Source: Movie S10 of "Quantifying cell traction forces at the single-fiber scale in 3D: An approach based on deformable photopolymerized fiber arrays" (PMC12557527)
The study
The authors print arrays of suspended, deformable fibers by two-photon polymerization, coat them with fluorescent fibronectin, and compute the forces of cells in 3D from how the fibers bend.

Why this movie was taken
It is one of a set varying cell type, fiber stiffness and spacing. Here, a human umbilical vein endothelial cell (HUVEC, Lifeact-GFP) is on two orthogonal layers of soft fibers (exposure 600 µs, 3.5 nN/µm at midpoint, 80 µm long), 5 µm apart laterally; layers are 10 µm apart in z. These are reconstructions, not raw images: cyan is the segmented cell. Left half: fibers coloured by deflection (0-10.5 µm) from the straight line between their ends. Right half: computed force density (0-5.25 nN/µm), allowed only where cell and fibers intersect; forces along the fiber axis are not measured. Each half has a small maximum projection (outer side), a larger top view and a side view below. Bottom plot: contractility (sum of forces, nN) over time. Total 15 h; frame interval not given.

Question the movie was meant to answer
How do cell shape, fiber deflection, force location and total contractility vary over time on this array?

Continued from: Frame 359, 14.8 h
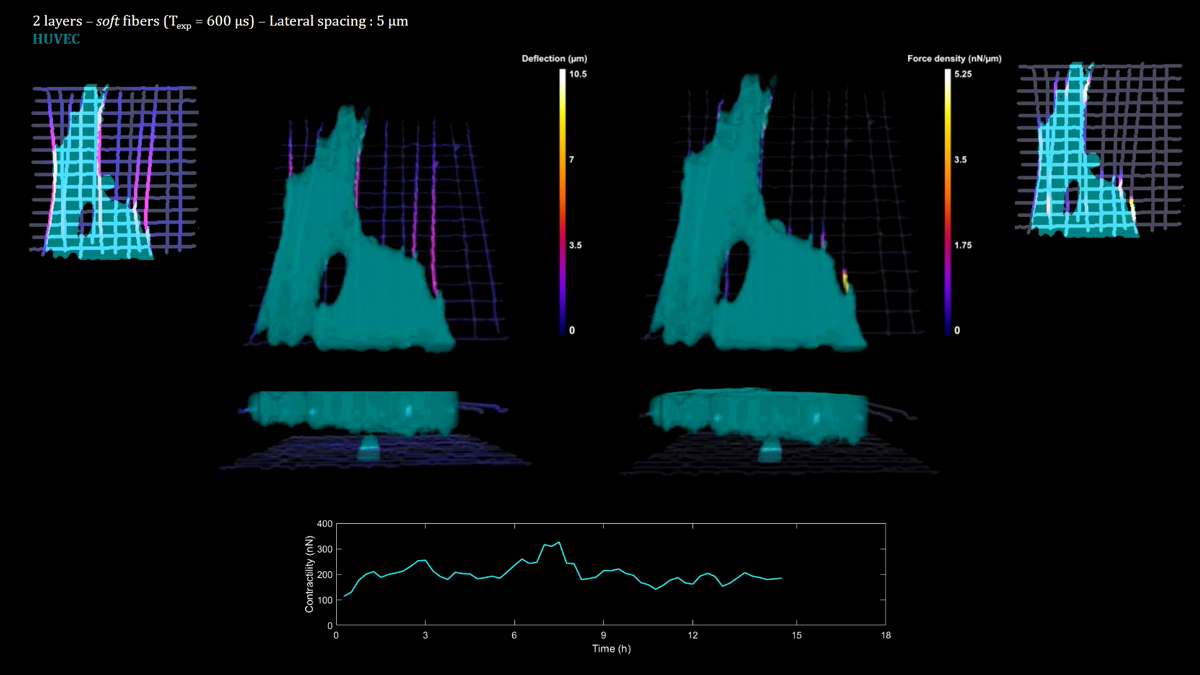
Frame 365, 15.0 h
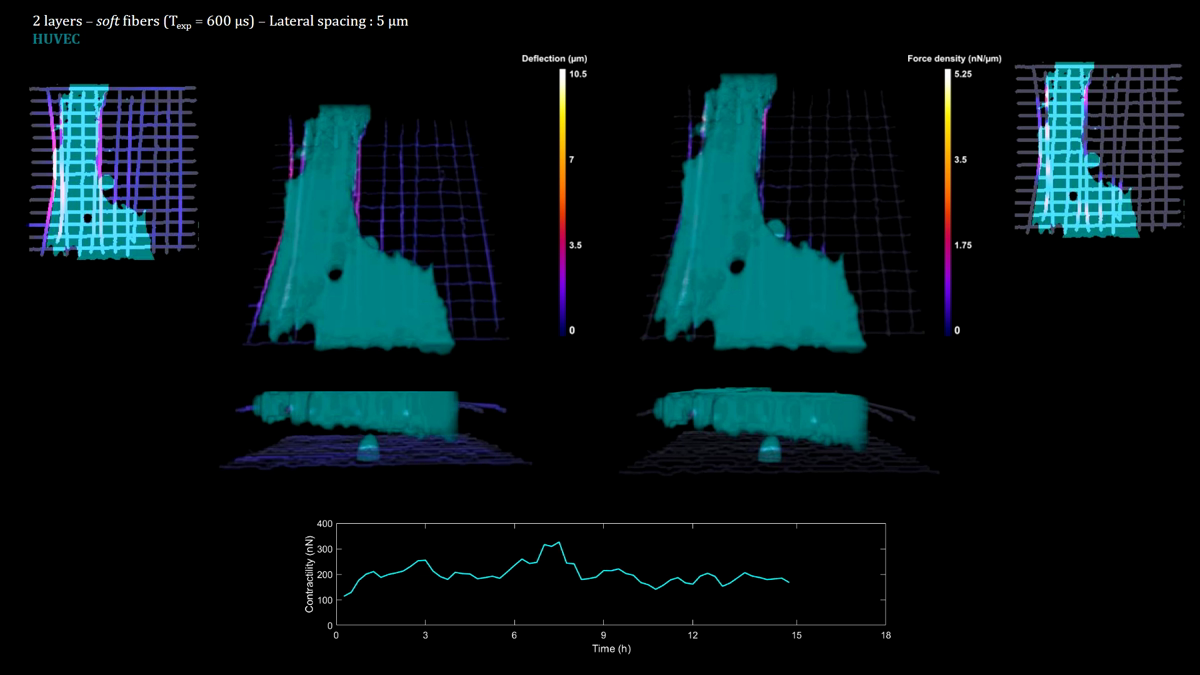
The cell nearly seals its ring and broadens its hold on the original end, while easing its sideways pull at the foot. The hole shrinks to a small pore, probably as lamella closes in from its margins. The narrow front widens across several upper fibers into a blunt end at the array edge, again fitting a guided tip followed by lamella.

On the former arm side, the foot stays spread at the newer end, but the outer fiber it pulled relaxes from about 3-4 to 1-2 µm and its force focus of over 4 nN/µm disappears. The cell edge shifts outward with that fiber, so tension probably fell without complete loss of contact. On the opposite flank, the edge draws in, exposing a fiber still bent about 3-4 µm.

Contractility slips from about 185 to 170 nN, so wider spreading again brings no net gain in measured force. The rounded lower-layer piece stays put, and visible lower fibers remain nearly straight: the cell ends the movie pulling mainly on the upper layer.

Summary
The endothelial cell probably grips fibronectin-coated fibers through integrins and pulls them with actomyosin, so sideways fiber bending reports its force. Already contracting at 0 h, it became a bridge between both fiber layers by 2 h. It then shuttled between the array's ends along the upper fibers, gathering at the newer end near 2.8, 4.3, 7, 10.8 and 14.3 h and at the original end near 3.3, 5.5, 8.5 and 13 h. Narrow tips usually led and broader lamella probably filled in behind them, while the losing end tapered to points and let go, sometimes abruptly (5.0, 12.4-12.6 h). Until about 7.5 h it also sent sheets and side arms along the crossing layer, growing T- or L-shaped. It pulled hardest at 7.0-7.5 h, while forked over both layers. It then dropped its last arm, and from about 8.5 h worked mainly on the upper layer, with a force low near 10.5 h, a U at 13.5 h, and a nearly sealed ring at 15 h. Release often cost force, but much less when a loaded front already existed. ("Upper" follows this side view; raw Movie S2 of the same cell labels that layer the lower plane.)

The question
The movie answers it partly. Shape changes continually: compact (0 h), elongated with a side sheet (5.0 h), shortened (8.5 h), columnar (11.7 h), nearly closed ring (15.0 h). Visible deflections usually reach 3-10 µm, highest where few fibers hold a retracting edge (9.8, 11.7 h). Visible force concentrates at protrusion edges, concave flanks and lingering grips, up to about 5 nN/µm. Contractility rises from 115 to 255 nN by 3 h, peaks near 325 nN around 7.5 h, falls to 140 nN near 10.5 h, then fluctuates between about 155 and 205 nN. It does not track spreading: its correlation with the cell's projected area is close to zero. The opaque body, unmeasured axial pull and occasional tracing errors leave force location incomplete; one cell cannot show that this array causes the behaviour.

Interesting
1. Contractility averaged about 225 nN while the cell worked on both layers (0.75-7.75 h) and about 185 nN afterwards. In a second HUVEC on equally soft fibers 10 µm apart (Movie S9), it also peaked near 160 nN while an arm pulled the crossing layer, then fell to about 50 nN once the arm was drawn in. Holding two directions may support higher tension, or the drop may be partly blindness: lower fibers report pull along upper ones. Confidence is moderate. Compare one- and two-layer arrays using fibers that also report axial strain, or cut the lower fibers.

2. The cell reversed end to end about nine times. The array's edges may force each turn: cancer cells on short fibronectin stripes also shuttle, losing polarity at one end and repolarizing toward the other (PMC7153896). Here new fronts often grew before the old end let go, so competing fronts may also switch polarity. The reversals are clear, their cause is not. Test longer arrays, image Rac and RhoA biosensors, and inhibit myosin II or ROCK.

3. The rounded lower-layer piece is probably not a fragment shed during these retractions. In the raw Lifeact movie of this cell it is a very bright sphere about 5 µm wide, first seen apart from the cell at 0.5 h, carried by it until about 4-5 h, then fixed in place to 15 h. It may be debris or a dead-cell body that arrived from outside, or a bleb shed before 0.5 h; I am fairly sure it is separate, unsure what it is. Its inclusion in the cell mask could assign it small false forces. Check with a membrane dye and a death marker, and mask it out.

